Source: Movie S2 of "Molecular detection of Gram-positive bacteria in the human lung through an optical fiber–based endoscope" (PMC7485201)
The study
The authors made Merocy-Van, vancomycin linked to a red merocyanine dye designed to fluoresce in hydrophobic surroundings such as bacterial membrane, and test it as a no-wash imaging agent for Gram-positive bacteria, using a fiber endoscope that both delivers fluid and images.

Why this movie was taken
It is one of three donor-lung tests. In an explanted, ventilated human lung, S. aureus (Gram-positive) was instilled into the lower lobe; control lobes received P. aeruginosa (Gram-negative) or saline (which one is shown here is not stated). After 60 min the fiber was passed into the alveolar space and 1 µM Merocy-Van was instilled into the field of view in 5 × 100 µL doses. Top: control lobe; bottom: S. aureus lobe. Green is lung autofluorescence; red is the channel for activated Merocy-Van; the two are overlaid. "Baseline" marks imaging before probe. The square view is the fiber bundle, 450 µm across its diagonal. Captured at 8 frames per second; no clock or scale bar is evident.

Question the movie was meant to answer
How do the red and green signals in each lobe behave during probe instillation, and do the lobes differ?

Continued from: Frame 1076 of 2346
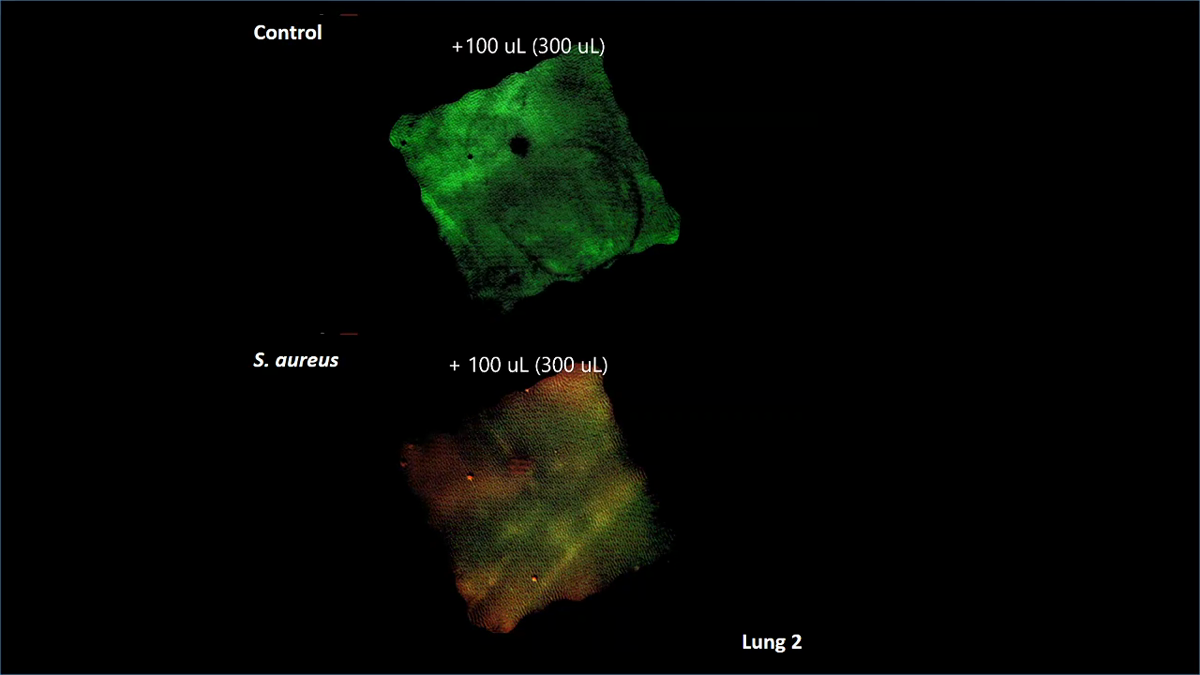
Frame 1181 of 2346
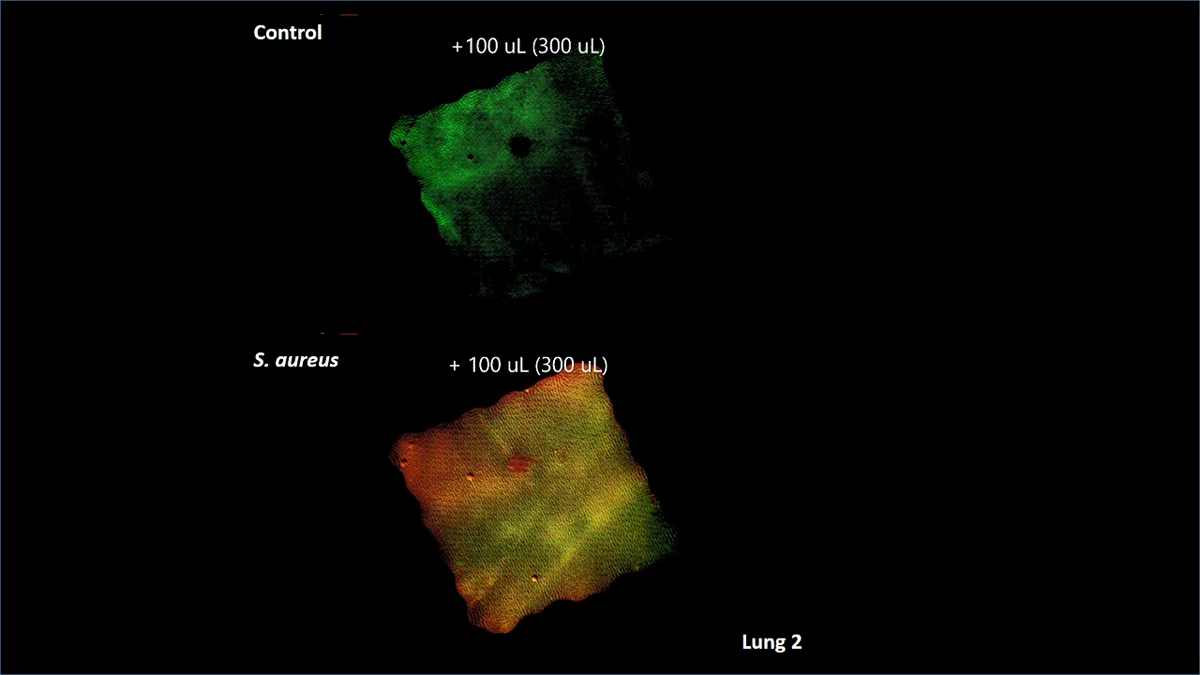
The S. aureus lobe brightens steadily as its wall returns to the fibre, and Merocy-Van signal and autofluorescence both about double over some 100 frames before easing at the end. Because they rise almost in step while the strand and patches keep their places, most of the gain is probably restored contact after the last lift. Probe signal nevertheless deepens most in the corner with little autofluorescence, which fits more dye entering membranes of S. aureus lying there, so I amend my note that the third dose had added nothing visible. The fibre defect also gains probe signal, so dye on the fibre face or stray light still contributes, and single bacteria remain unresolved.

The control wall presses closer, holds, then loses contact across the round outline and neighbouring corner within the last 15 frames, leaving only faint streaks there. This fall again comes about 150 frames after the previous one, which strengthens the breathing reading. Tissue beyond the outline dims less, so a local fluid or air layer probably thickened. The rim shows no clear glow this time, weakening the alveolar-opening reading. The control still shows no probe activation, even at its brightest.

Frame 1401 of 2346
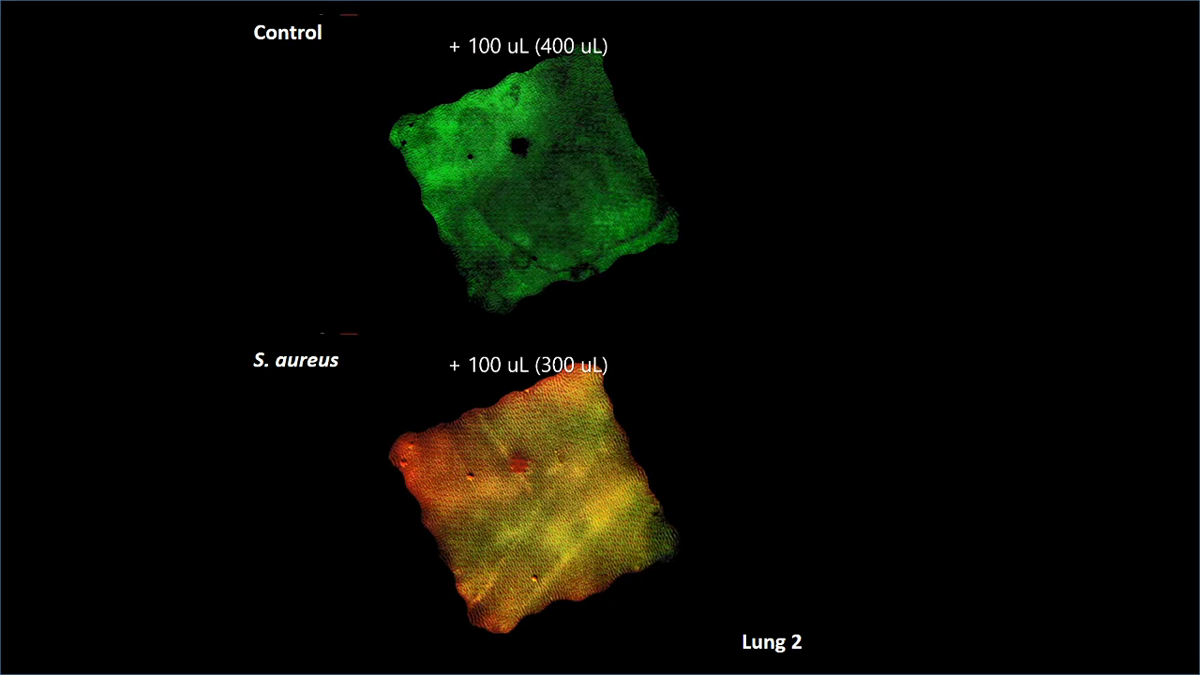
The S. aureus lobe dips and recovers about once every 150 frames, and each dip leaves more Merocy-Van signal than the one before. Both channels fall and return together with the strand in place, so contact changes drive most of the movement, probably with breathing. Compared at the same phase, however, probe signal at the two low points here is two and two and a half times that of the previous dip, while autofluorescence is 1.6 and two times. That faster climb fits dye still accumulating in S. aureus membranes, though closer contact accounts for much of it and dye on the fibre face or host tissue could also build up.

The control wall lifts from the fibre twice without activating Merocy-Van. Between the two lifts its picture switches to the fourth-dose recording, in which one side of the round outline lies about 60 µm further out. At best contact the outline is a smooth, dark-edged oval, roughly 200 by 300 µm, with small rings of about 30 µm along its edge. An arc of the edge glows when the wall is away and darkens when contact improves, as a refracting liquid-air boundary might. This moves me back to a trapped, flattened bubble with smaller bubbles around it, though a tissue fold is not excluded.

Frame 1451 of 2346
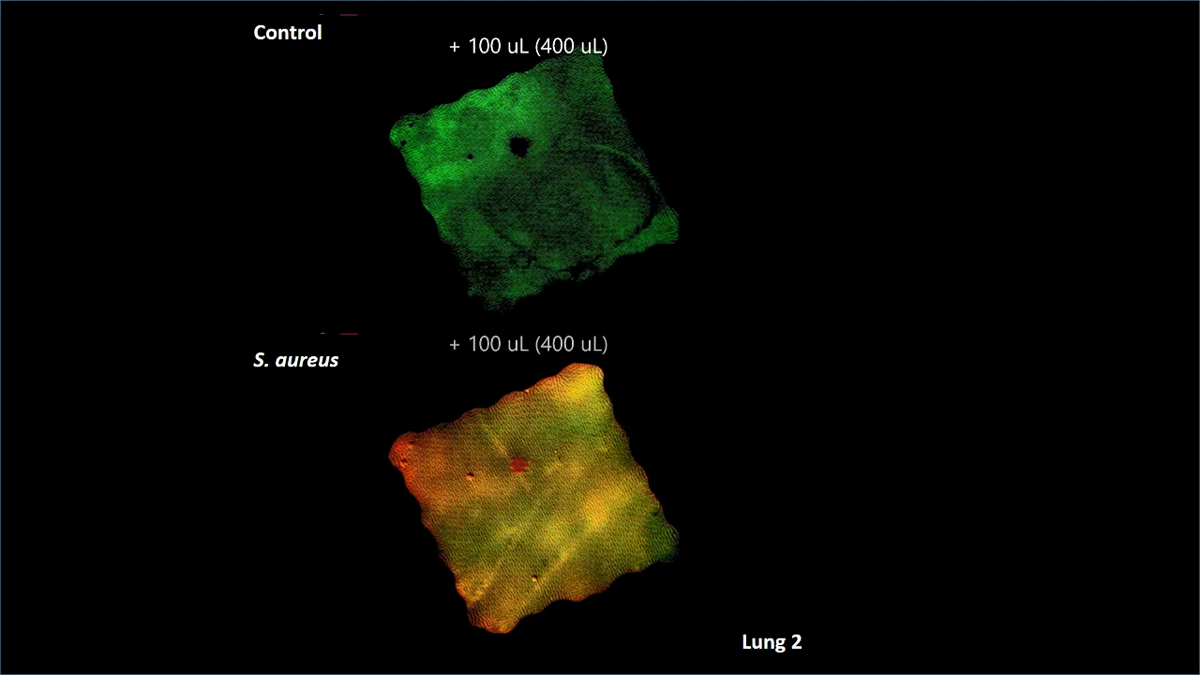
The S. aureus lobe keeps its Merocy-Van pattern as its recording changes to the fourth dose. Up to the change both signals are still climbing after the last dip. Both then drop by about a sixth between one stored frame and the next, in the gap between labels, so the loss belongs to the switch and shows neither washout nor bleaching. The oblique strands and the overall balance of probe signal to autofluorescence carry over, although one corner now shows relatively more tissue glow. Labelled material has therefore stayed on the same tissue across an unrecorded pause, which fits dye retained in S. aureus membranes without excluding dye on host tissue or the fibre face.

The control wall completes another loss of contact, about 150 frames after the last, mostly around the oval, and starts to recover only at the end. Part of the oval's edge glows throughout the low phase, repeating the earlier pattern and keeping a trapped bubble the likelier reading. The control still activates no visible probe after its fourth dose.

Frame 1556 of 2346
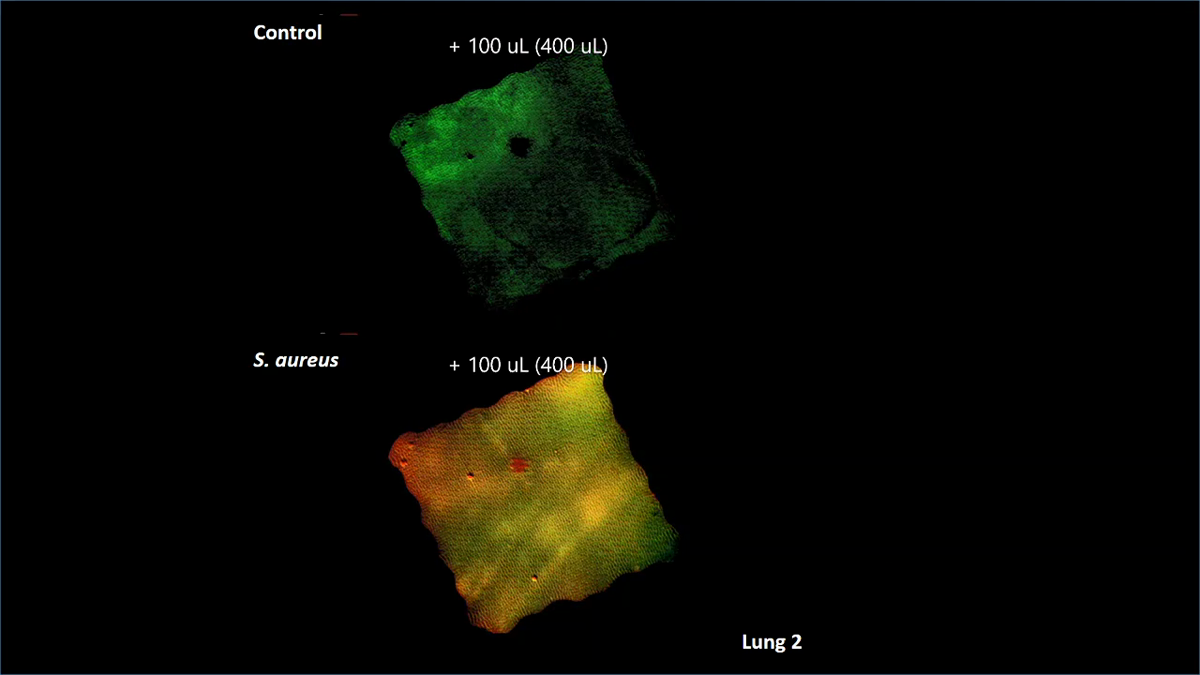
The control wall presses back against the fibre and then lifts away, still without activating Merocy-Van. Its autofluorescence recovers within about 20 frames, climbs a little further, holds, then collapses within the last 15, about 150 frames after its previous collapse. Tissue inside the oval fades most. The oval keeps its place, with a dark rim during contact and a fainter, partly glowing one afterward. Smaller round outlines, roughly 30-60 µm, sharpen beside it during contact. Such a cluster fits bubbles trapped in surfactant-rich fluid, while breathing probably moves the wall. A brightly coupled wall without probe signal shows that contact is not what the control lacks.

The S. aureus lobe, in its fourth-dose recording, gains no clear Merocy-Van signal. Both signals change by only a few per cent, then dim at the very end as the oblique strands blur, suggesting that the wall is lifting here too. Accessible sites on S. aureus may be nearly filled, but worsening optical contact could hide new binding.

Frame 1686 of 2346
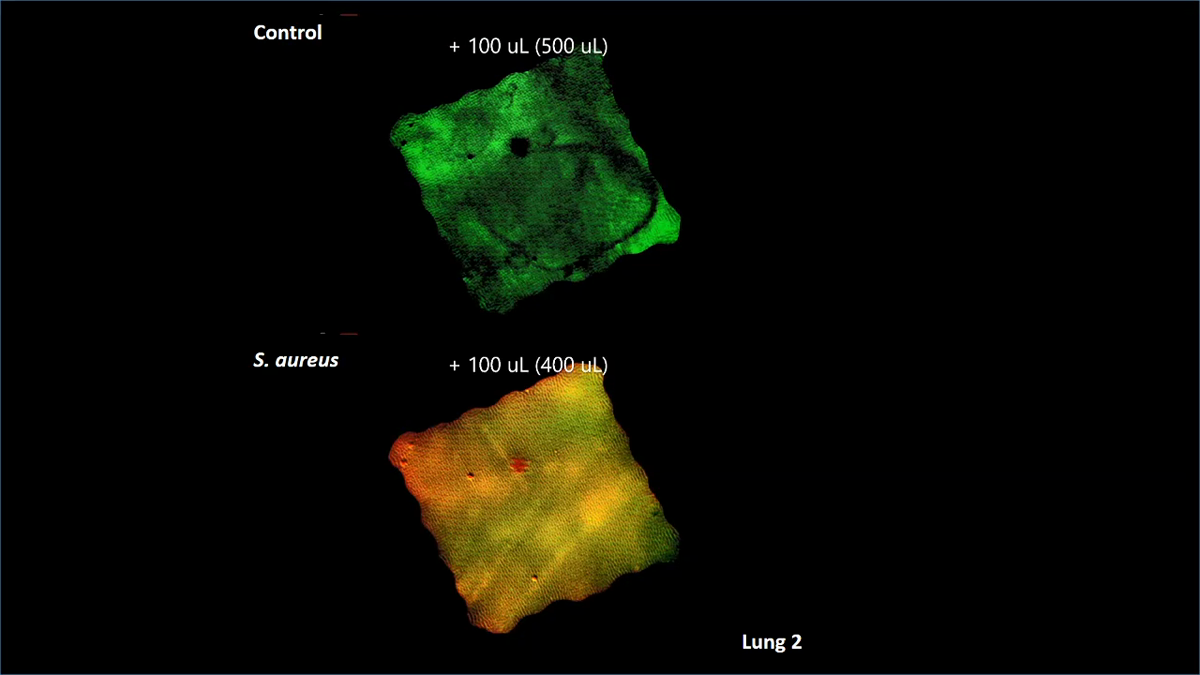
The control wall settles back against the fibre, and its picture then switches to the fifth and final dose's recording, still with no activated Merocy-Van. Its autofluorescence stays low for about 40 frames, with part of the oval's edge glowing, then recovers over about 40. In the new recording the oval and its small neighbouring rings lie where they were, but the tissue inside is broken into bright and dark patches, which then dim unevenly. The patching arose off camera, so it cannot be tied to fluid flow that was seen. The outlines evidently survived whatever handling and injection came between, so bubbles must be well pinned; a tissue fold would also persist.

The S. aureus lobe, still at its fourth dose, completes a dip and regains about 40% in probe signal and a third in autofluorescence as its oblique strands sharpen, supporting my suspicion that poorer coupling had dimmed it. Probe signal strengthens a little more toward the corner with least autofluorescence, so some additional dye may be entering S. aureus membranes, but the gain is too small to separate from better contact.

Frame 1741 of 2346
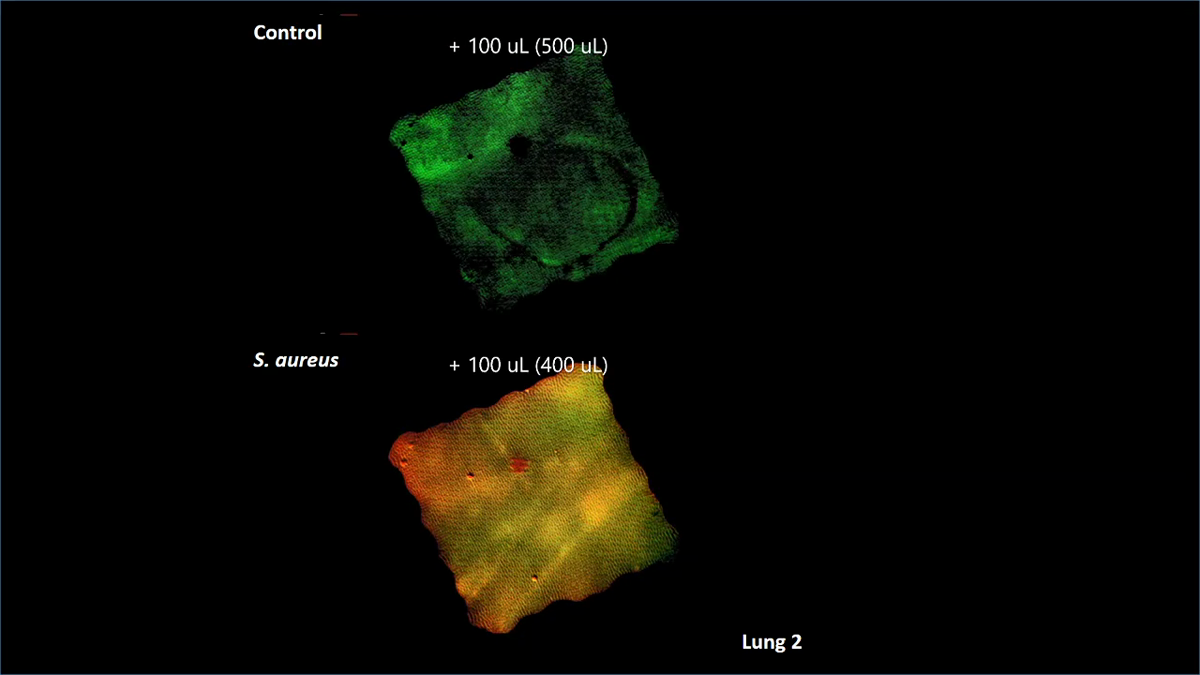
The control wall lifts from the fibre during its fifth-dose recording and starts to return, still without activating Merocy-Van. Its autofluorescence collapses within about 10 frames, most completely in and around the oval, stays low for about 40, and partly recovers at the end. Tissue in the opposite corner keeps its contact, so a fluid layer probably thickened locally under breathing or injection pressure.

As contact returns, one side of the oval lies roughly 30 µm further in, while the opposite side hardly moves. I had called this structure well pinned, but one margin evidently gives. A bubble flattened less firmly, because the wall presses more lightly, would shrink its footprint this way, although a shifting fold could look similar.

The S. aureus lobe holds its Merocy-Van pattern and strands in place while both signals dip together by about a tenth, probably another small retreat of the wall. The stable pattern fits dye retained in S. aureus membranes, although dye stuck to tissue or the fibre would also persist.

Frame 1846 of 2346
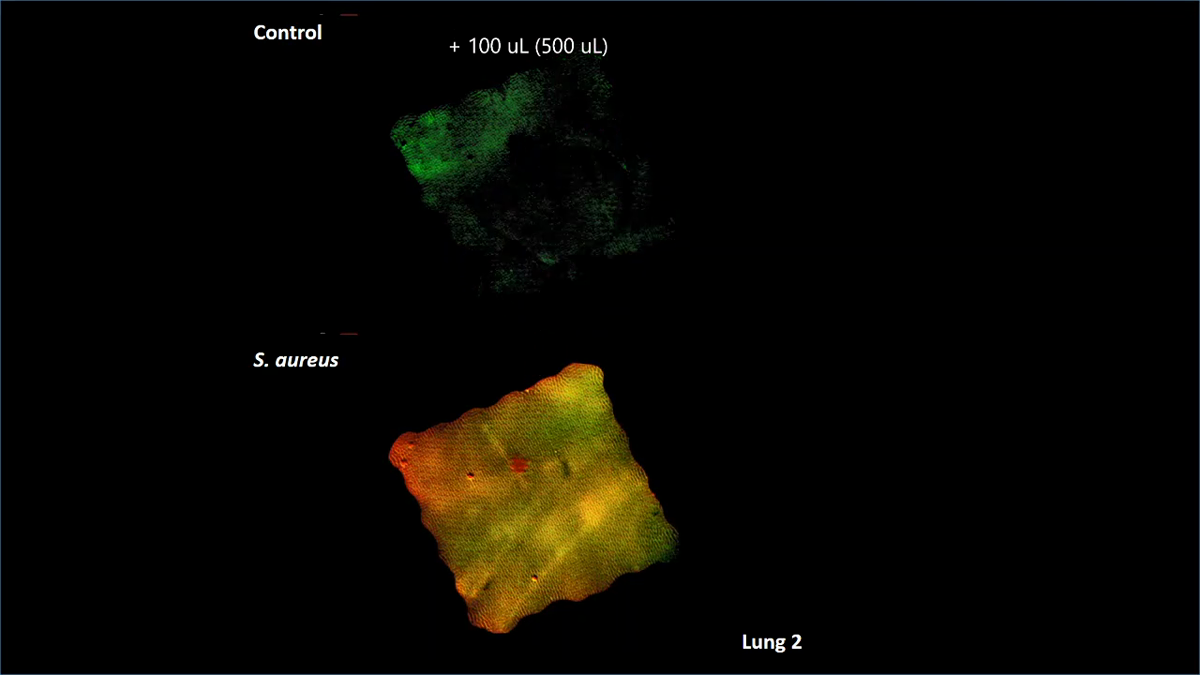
The control wall returns to full contact with the fibre, then lifts away again, still without activating Merocy-Van after all five doses. Its autofluorescence recovers within about 30 frames, holds for about 60, then collapses within the last 15, with only one corner staying coupled. Within each recording the collapses come about 150 frames apart whatever the dose label, so breathing is likelier than injection. The oval's shifted edge stayed where it was at full contact, which weakens my idea that lighter pressure had shrunk the bubble.

The S. aureus lobe brightens by about a quarter in both signals as its wall recovers from the last dip, with oblique strands and Merocy-Van pattern in place. At the very end its picture switches to the next recording after the fourth-dose label has gone. The new view is dimmer and has two small dark marks, about 15-30 µm, whose arrival was not filmed; bubbles or debris probably settled in front of the fibre meanwhile. The pattern carries over, which still fits dye held in S. aureus membranes.

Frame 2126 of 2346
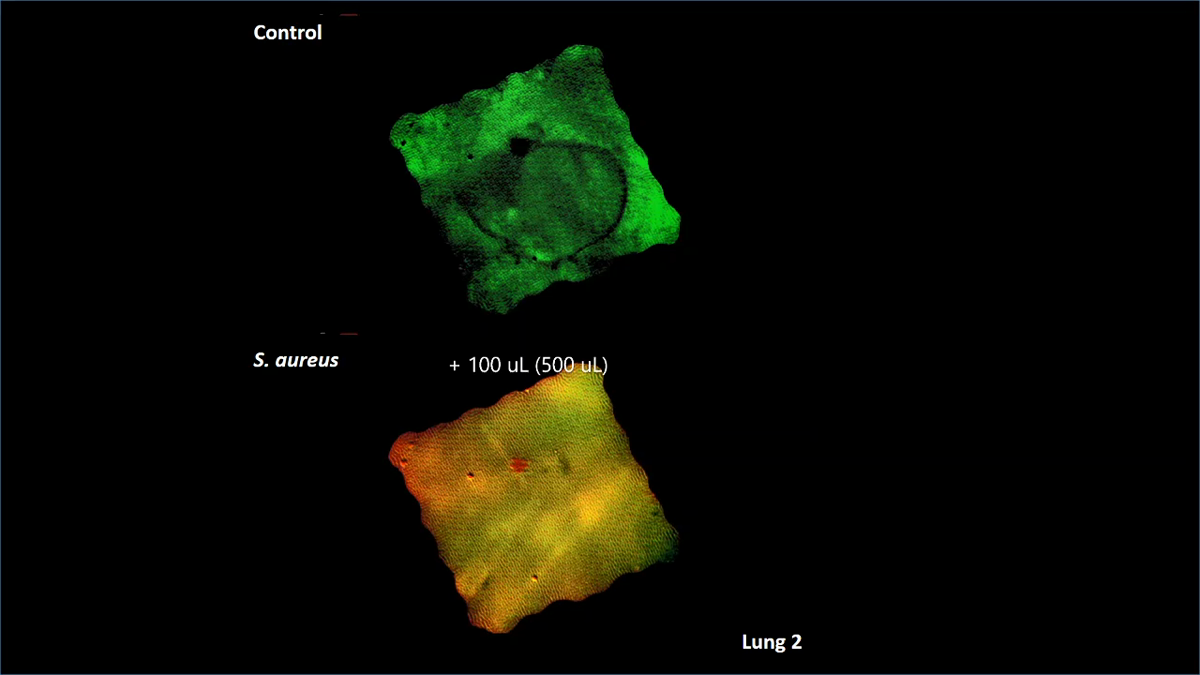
A small autofluorescent body drifts across the S. aureus lobe during the final dose. It is about 15 µm across, appears early in the interval, travels roughly 110 µm within some 20 frames, stops near a short strand for about 50 frames and then vanishes. It glows far more in the autofluorescence than in the probe channel, so an alveolar macrophage or cell fragment carried by injected fluid is more likely than a clump of labelled S. aureus, which should be probe-rich. The whole field meanwhile brightens by about a quarter in both channels, falls back, and begins a second, smaller cycle. The probe-rich corner keeps no lasting gain, so contact rather than new binding explains the change. Accessible S. aureus sites may be nearly filled, but bleaching or thicker fluid could hide further binding.

The control wall regains contact within about 80 frames, and the oval returns with a dark rim and no probe signal. After that its image is completely unchanged for the rest of the interval, missing the next lift its rhythm predicts. Its recording has ended on a held image, so this stillness cannot show that ventilation stopped or that the control remained unlabelled.

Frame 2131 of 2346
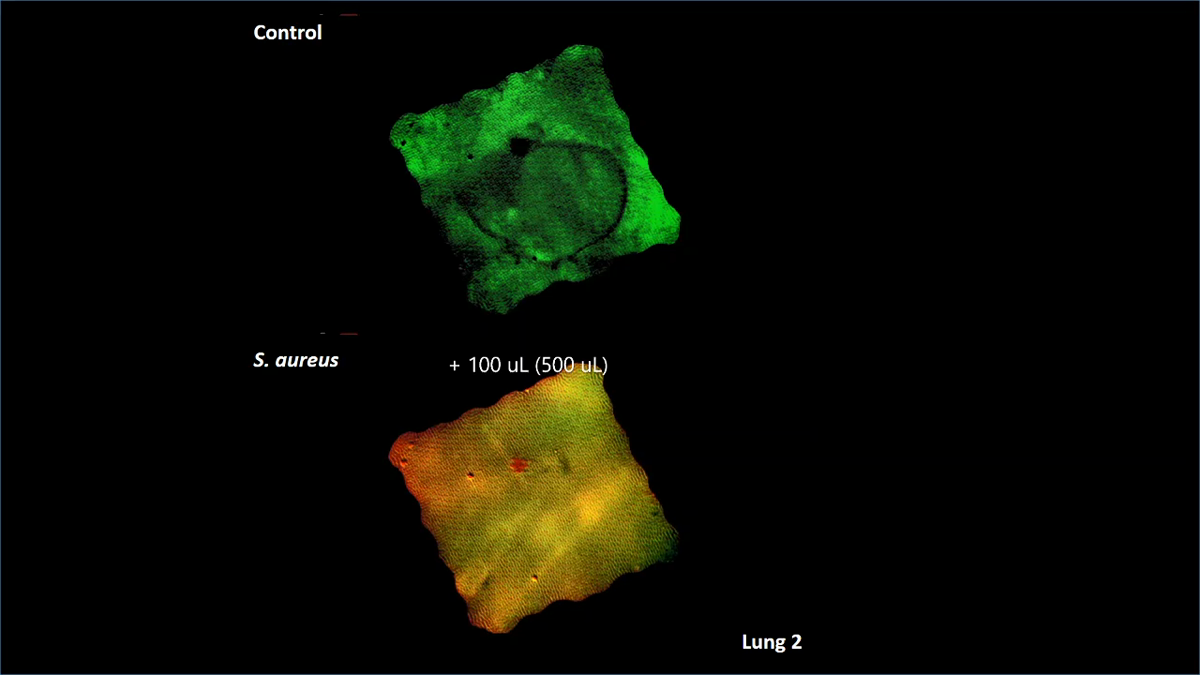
The S. aureus lobe dims by about 4% in both channels over these five frames and otherwise looks the same. It keeps its softened oblique strands, its probe-rich corner and the autofluorescence-dominated corner opposite. A small loss shared by both signals suggests that the wall is starting to move away from the fibre again rather than that dye is leaving. The interval is too short to tell whether binding has saturated, and dye retained in S. aureus membranes would look the same here as dye stuck to host tissue or the fibre face.

The control lobe is unchanged, with its dark-rimmed oval in place and no probe signal. Because its recording has ended on a held image, this adds no new evidence that the control stays unlabelled.

